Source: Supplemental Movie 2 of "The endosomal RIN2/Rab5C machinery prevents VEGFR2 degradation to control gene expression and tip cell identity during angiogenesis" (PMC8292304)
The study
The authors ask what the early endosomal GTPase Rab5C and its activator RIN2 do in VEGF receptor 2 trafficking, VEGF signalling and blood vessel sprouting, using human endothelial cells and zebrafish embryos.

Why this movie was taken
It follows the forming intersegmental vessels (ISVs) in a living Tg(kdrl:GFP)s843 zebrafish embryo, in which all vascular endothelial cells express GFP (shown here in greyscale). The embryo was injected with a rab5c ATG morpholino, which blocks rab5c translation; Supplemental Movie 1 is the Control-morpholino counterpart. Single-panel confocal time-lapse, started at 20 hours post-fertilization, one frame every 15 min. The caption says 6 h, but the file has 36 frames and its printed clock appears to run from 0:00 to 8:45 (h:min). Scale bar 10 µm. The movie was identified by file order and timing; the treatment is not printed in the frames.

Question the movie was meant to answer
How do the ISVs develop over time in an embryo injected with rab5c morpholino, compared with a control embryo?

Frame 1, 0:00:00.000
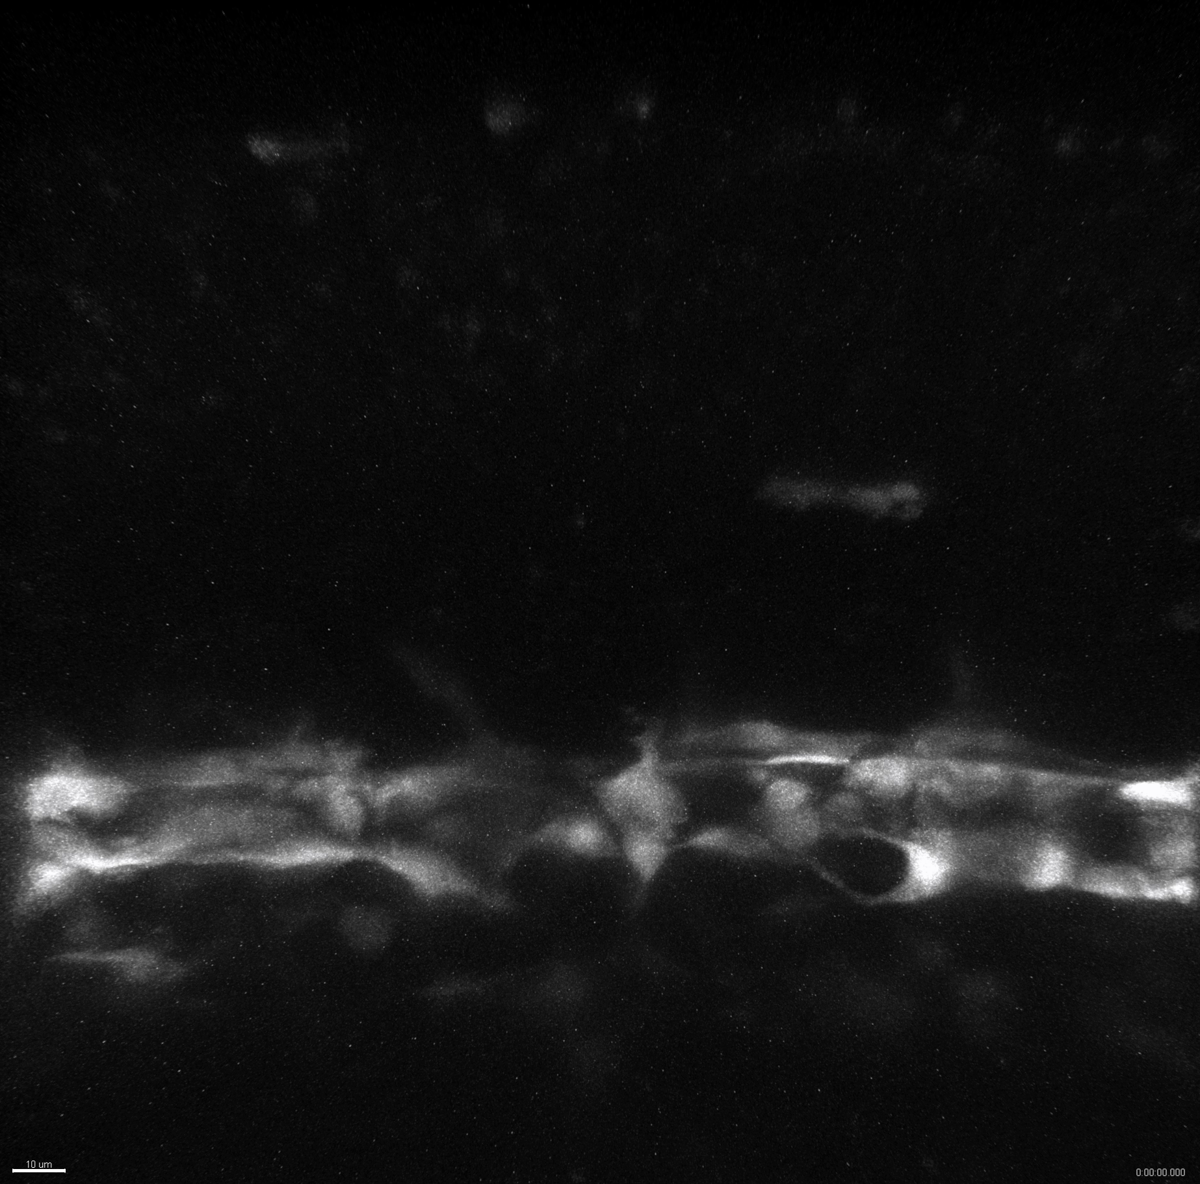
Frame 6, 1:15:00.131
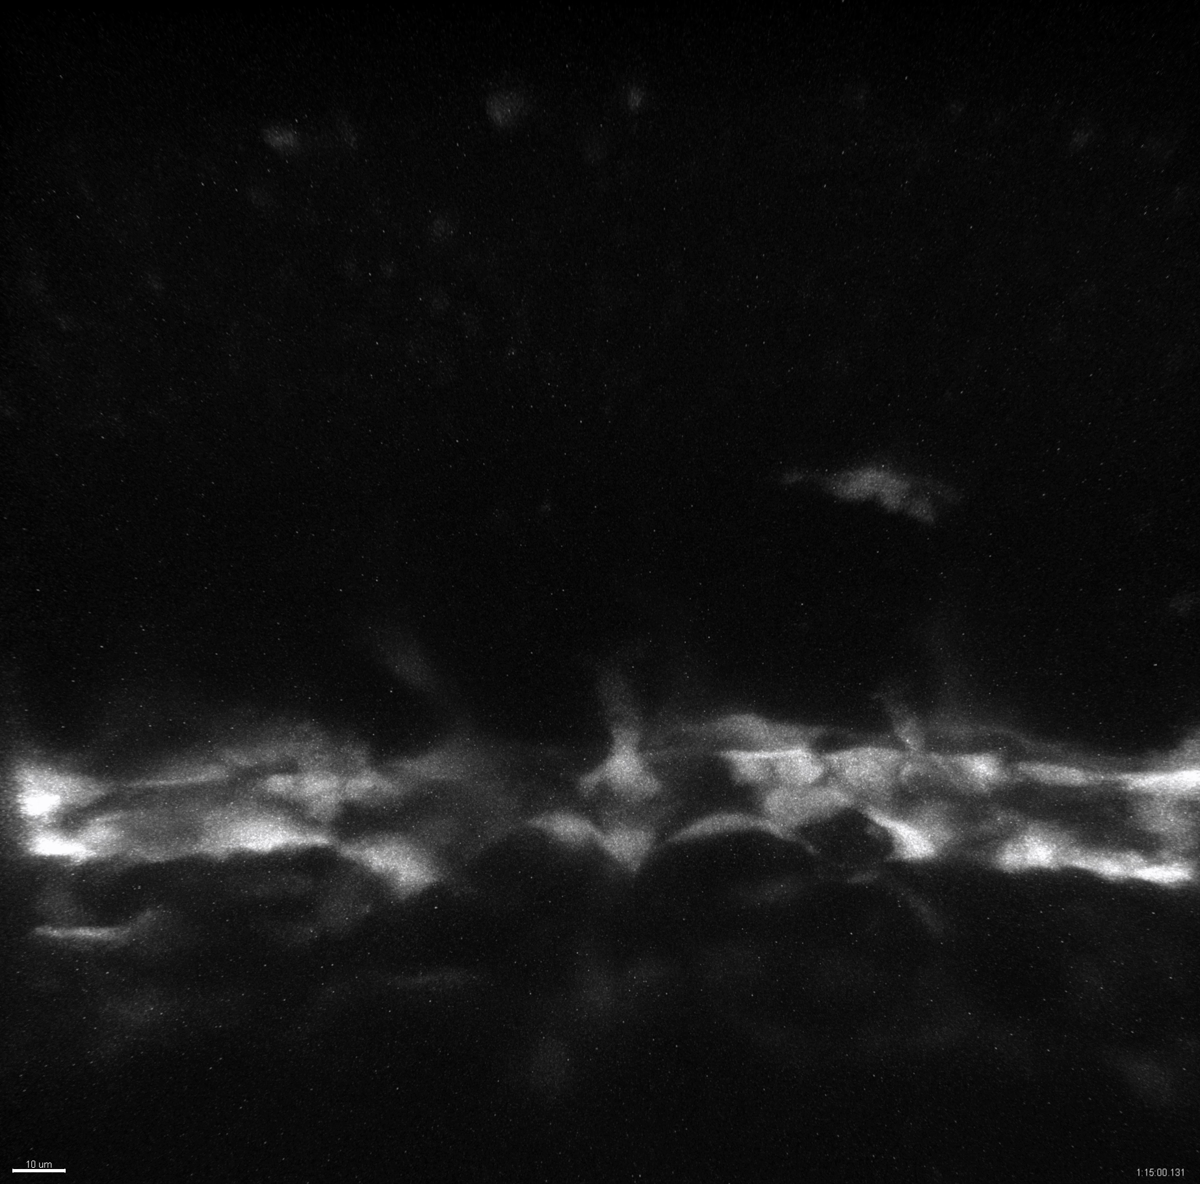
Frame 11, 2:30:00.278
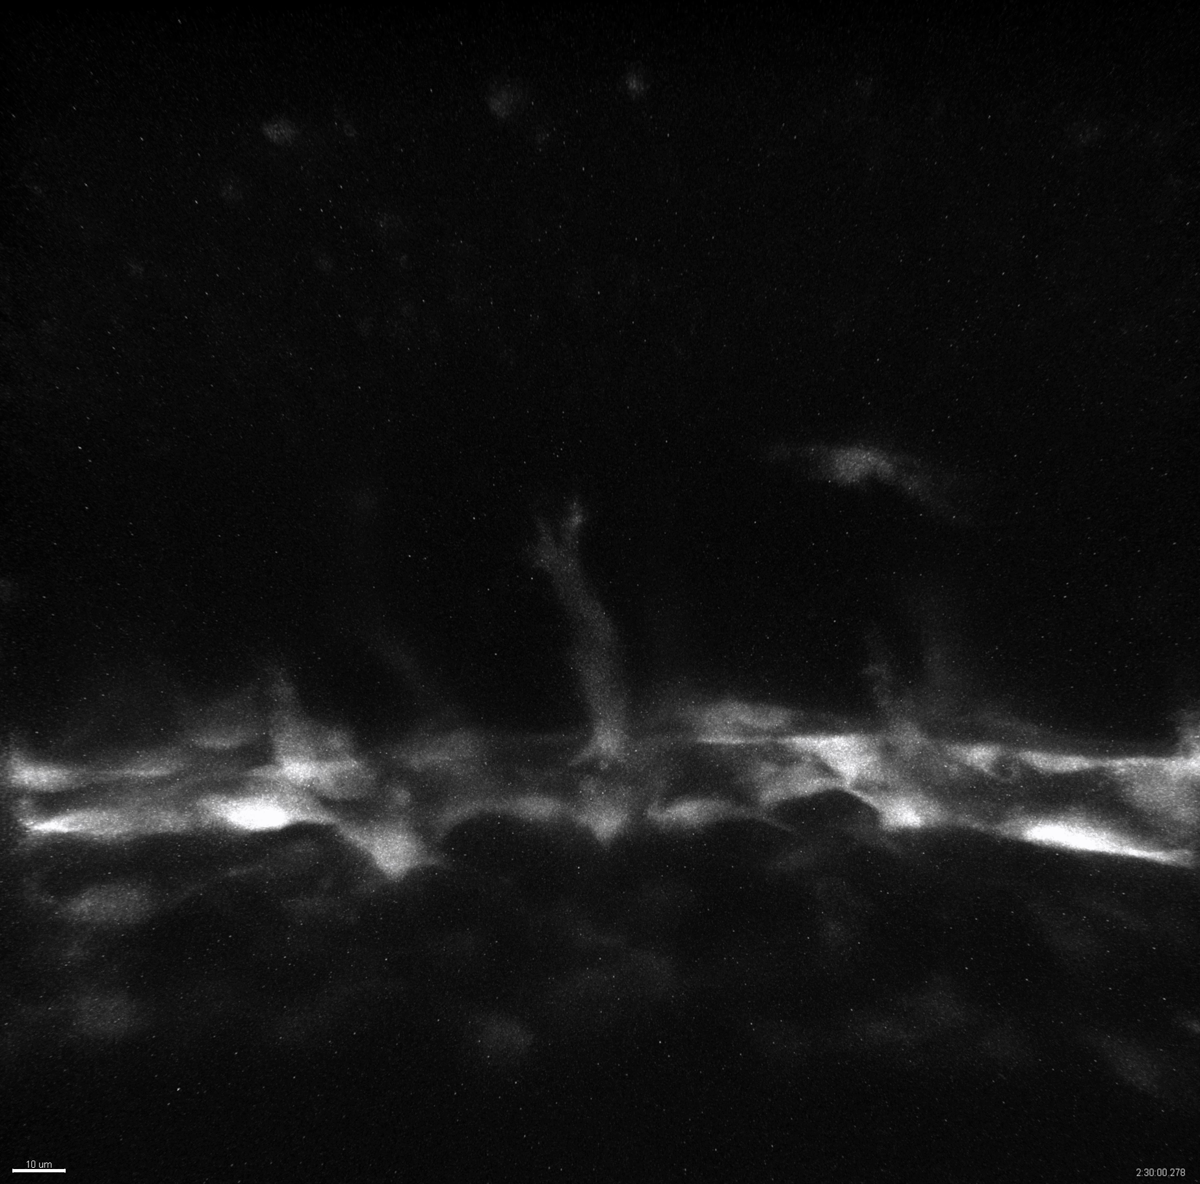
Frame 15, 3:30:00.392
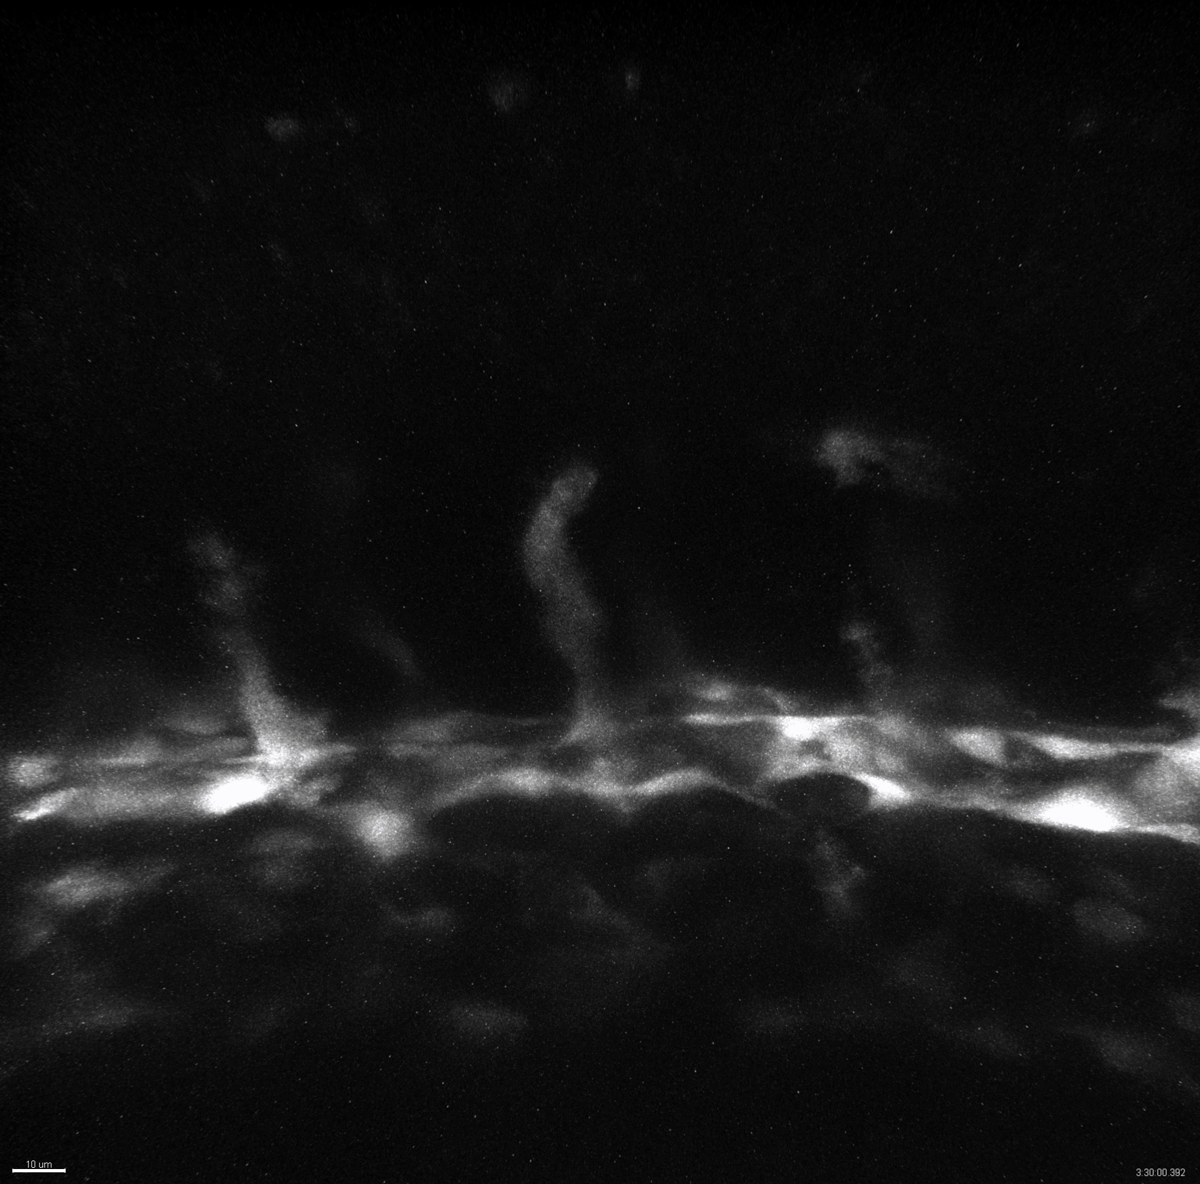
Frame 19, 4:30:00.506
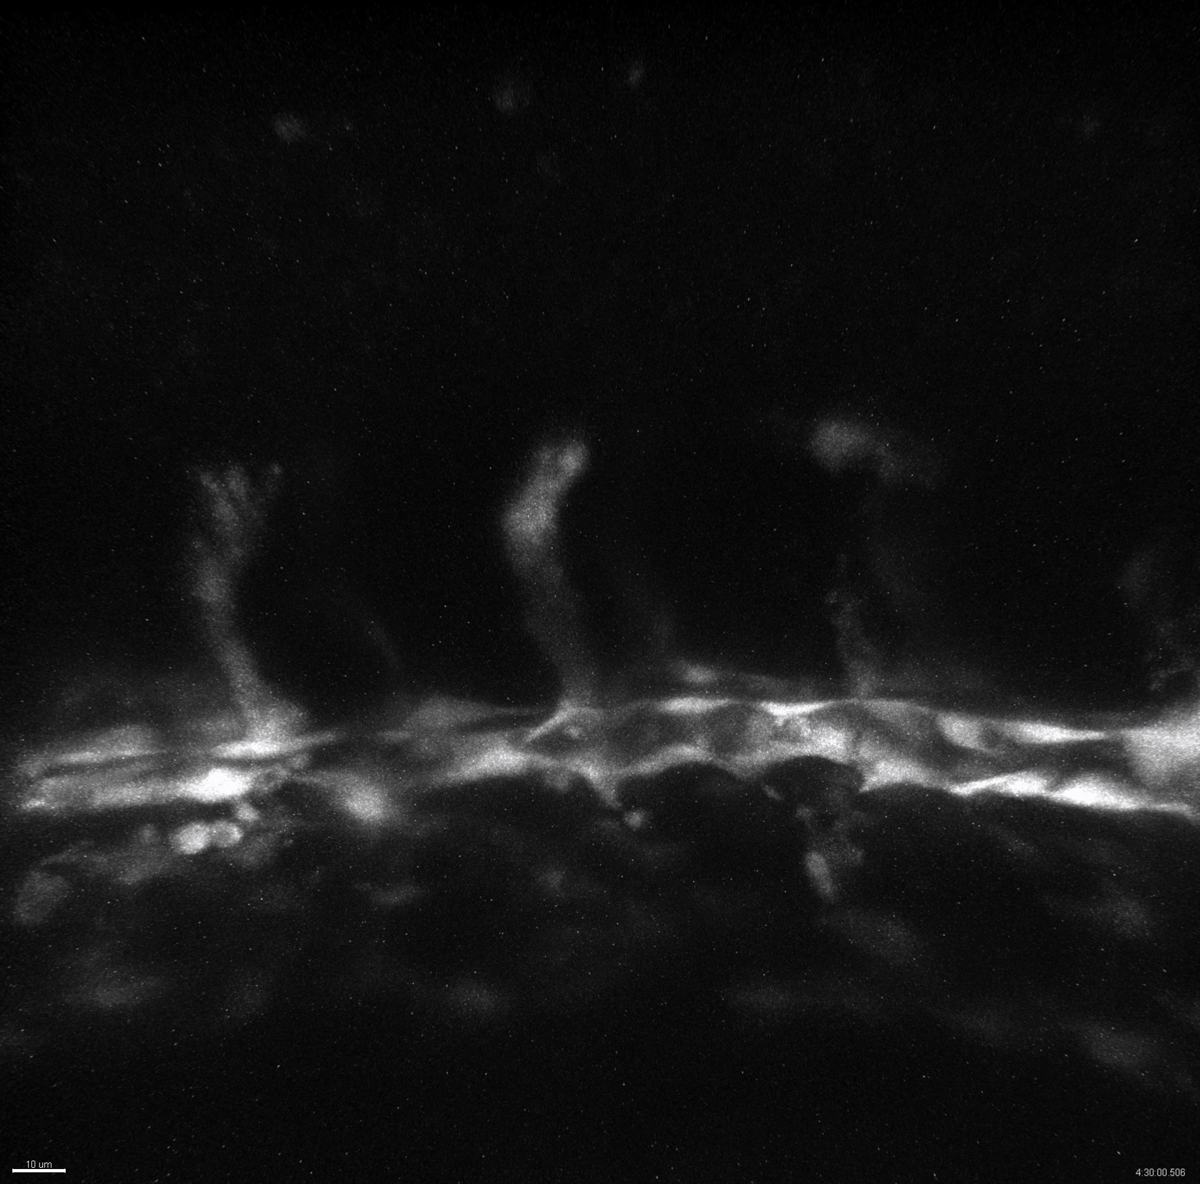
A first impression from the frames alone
Sprouts that start hours apart stop at one height, already occupied by an AP-elongated GFP-positive cell before any of them arrives. Seen: the mid-field sprout leads from about 1:15 and its neighbour follows from about 2:00. The edge site is short at about 3:45 and a blurred structure of roughly similar height by about 6:00-6:45. All end near mid-trunk. The solitary mid-trunk cell lies at nearly the same level at 0:00, stretched along the body axis. The faint dorsal cells keep a roughly constant distance from the aorta until they leave view, so the late rise is whole-trunk movement. Known: wild-type tips slow at the horizontal myoseptum. Inference: arrest is set by position, not by elapsed time or general exhaustion, so Rab5C loss may matter mainly for passing a boundary. The early cell may mark that boundary before the sprouts reach it.

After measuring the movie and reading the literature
Two Rab5c-depleted vessel sprouts halt at mid-trunk
In one rab5c-morphant fish embryo, two vessel sprouts that rose about an hour apart both stopped about 50 µm above the aorta, a zone where control sprouts also slow for about three hours before climbing on, which the source paper already scores as a halt at the horizontal myoseptum.

What is missing comes first. The myoseptum is unlabelled, the control is not stage-matched, there is one morphant movie, and its last frames are too dim to use. Why the sprouts stop is therefore untested.

What is seen: two of four vessel sites share a plateau. Relative to the local aorta, the mid-field sprout rises at about 25 µm/h and then holds 49.8±1.7 µm from 3:15 to 7:15. Its left neighbour follows 1.2 h later and holds 48.1±0.8 µm from 4:00. This is not drift. It is also not 'hours apart'. The one site that lags by about three hours is at the field edge, blurred, and stays 5-7 µm lower, which counts against one exact height.

The fourth site holds a lone GFP-positive cell, at about this level from the first frame and elongated along the body. No stalk is visible below it at first. It becomes compact, and a thin sprout from the aorta reaches it by about 5:30-6:00. So this site is not another sprout that climbed and stopped.

In the control, none of three sprouts stops flat. All three creep through the same zone at 3.2-4.3 µm/h for the first 3.25 h; later one climbs to 98 µm, while another holds again at 66 µm for two hours. This supports a slow zone at mid-trunk, but cuts both ways. The morphant is flatter than the control, yet was followed for only 4-5 h in that zone, against at least 3.0-3.75 h in the control. A long pause, a late start and lasting arrest cannot be separated here. A common maximum sprout length would also give a common height. In stills of a second morphant, three of four sprouts look similar by eye and one is shorter.

The source paper already gives the main result: vessels halt at the level of the horizontal myoseptum, scored as 'half' after dominant-negative Rab5C, two morpholinos and a mutant, and after rin2 knockdown. Vegfr2 is reduced. Wild-type sprouts elsewhere show a mild dip in speed, with the lead cell dividing at the myoseptum.

The boundary-marker idea is not supported: one cell at one site, absent in the control and in the second morphant, and the two clean sprouts stop without one. Its later joining to a sprout is the only part I did not find reported, and it rests on one event in a projection. I judge a position-linked halt about 65% likely for this embryo (inference). The finding is real in part, expected, and of low interest.

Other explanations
1. Delay rather than arrest: sprouts arrived late and were still waiting when the record became unusable. For: control already at 40-46 µm at frame 1; control spent at least 3.0-3.75 h in the 41-55 µm band versus 5.0 h (mid) and 4.0 h (left) followed in the morphant, both cut off. Against: flat plateau (-0.4 to 0.8 µm/h) versus creep in 3 of 3 controls (3.2-4.3 µm/h); fixed 30-32 hpf data show excess 'half' vessels. About 45%; compatible with a position-linked halt, so it does not compete with it for the same probability.

2. Maximum sprout length or weak growth. All sprouts start at the aorta, so a common length gives a common height; this movie cannot separate it from a boundary. Against: normal rise then an abrupt stop. About 25%.

3. Drift, focus or dimming. Excluded for 3:15-7:15 (aorta-relative, stable brightness); accounts for 8:00-8:45. About 5%.

4. Lone cell as boundary marker. Counts against it: 1 cell at 1 of 4 sites, absent in the control and in the second morphant; the clean sprouts stop without one. About 3%.

5. Identity of the cell, unlabelled: endothelial cell detached or migrated early and later joined (about 55%); stray somite-derived or other GFP cell overlapping in projection (about 35%, a check for the existence of somite-derived endothelial cells); muscle pioneer (about 10%). A stalk too thin to detect cannot be excluded.

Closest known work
Nearest: PMC8292304 (source, opened): same halt level, scored at 30-32 hpf. Left as new: only the timing in one embryo and one lone cell later joined by a sprout.

PMC8412281 (opened): wild-type lead cell divides at the horizontal myoseptum, mild speed dip at 26-27 hpf; sema3fb mutants stall and later recover. Different gene; heights there are nuclear distances (wild type 44±8 µm at 25 hpf), not tips, so only loosely comparable.

PMC10495111 (opened): somite-derived endothelial cells leave the somite from 12 somites; none shown joining a sprout in the passages read.

PMC5785718 (opened): laminin gamma-3 and muscle pioneers at the myoseptum; no primary-sprout arrest in passages read.

PMC11855996 and PMC6451255, opened: nothing matching.

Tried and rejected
First tip tracker: noisy aortic reference, outliers at frames 1, 22-23, 32-36; replaced. In the control, tracker values for sprout A after frame 19 were not used, because it leaves its window. Edge site: not used as support. 'Hours apart': rejected for the clean pair (1.2 h). 'Controls simply pause like the morphant': rejected as stated, since 3 of 3 creep. 'Late rise is growth': rejected. Nine literature searches found no lone mid-trunk endothelial cell joined by a sprout; kdrl-mutant half-vessel papers were sought and not retrieved, so absence in print is not established.

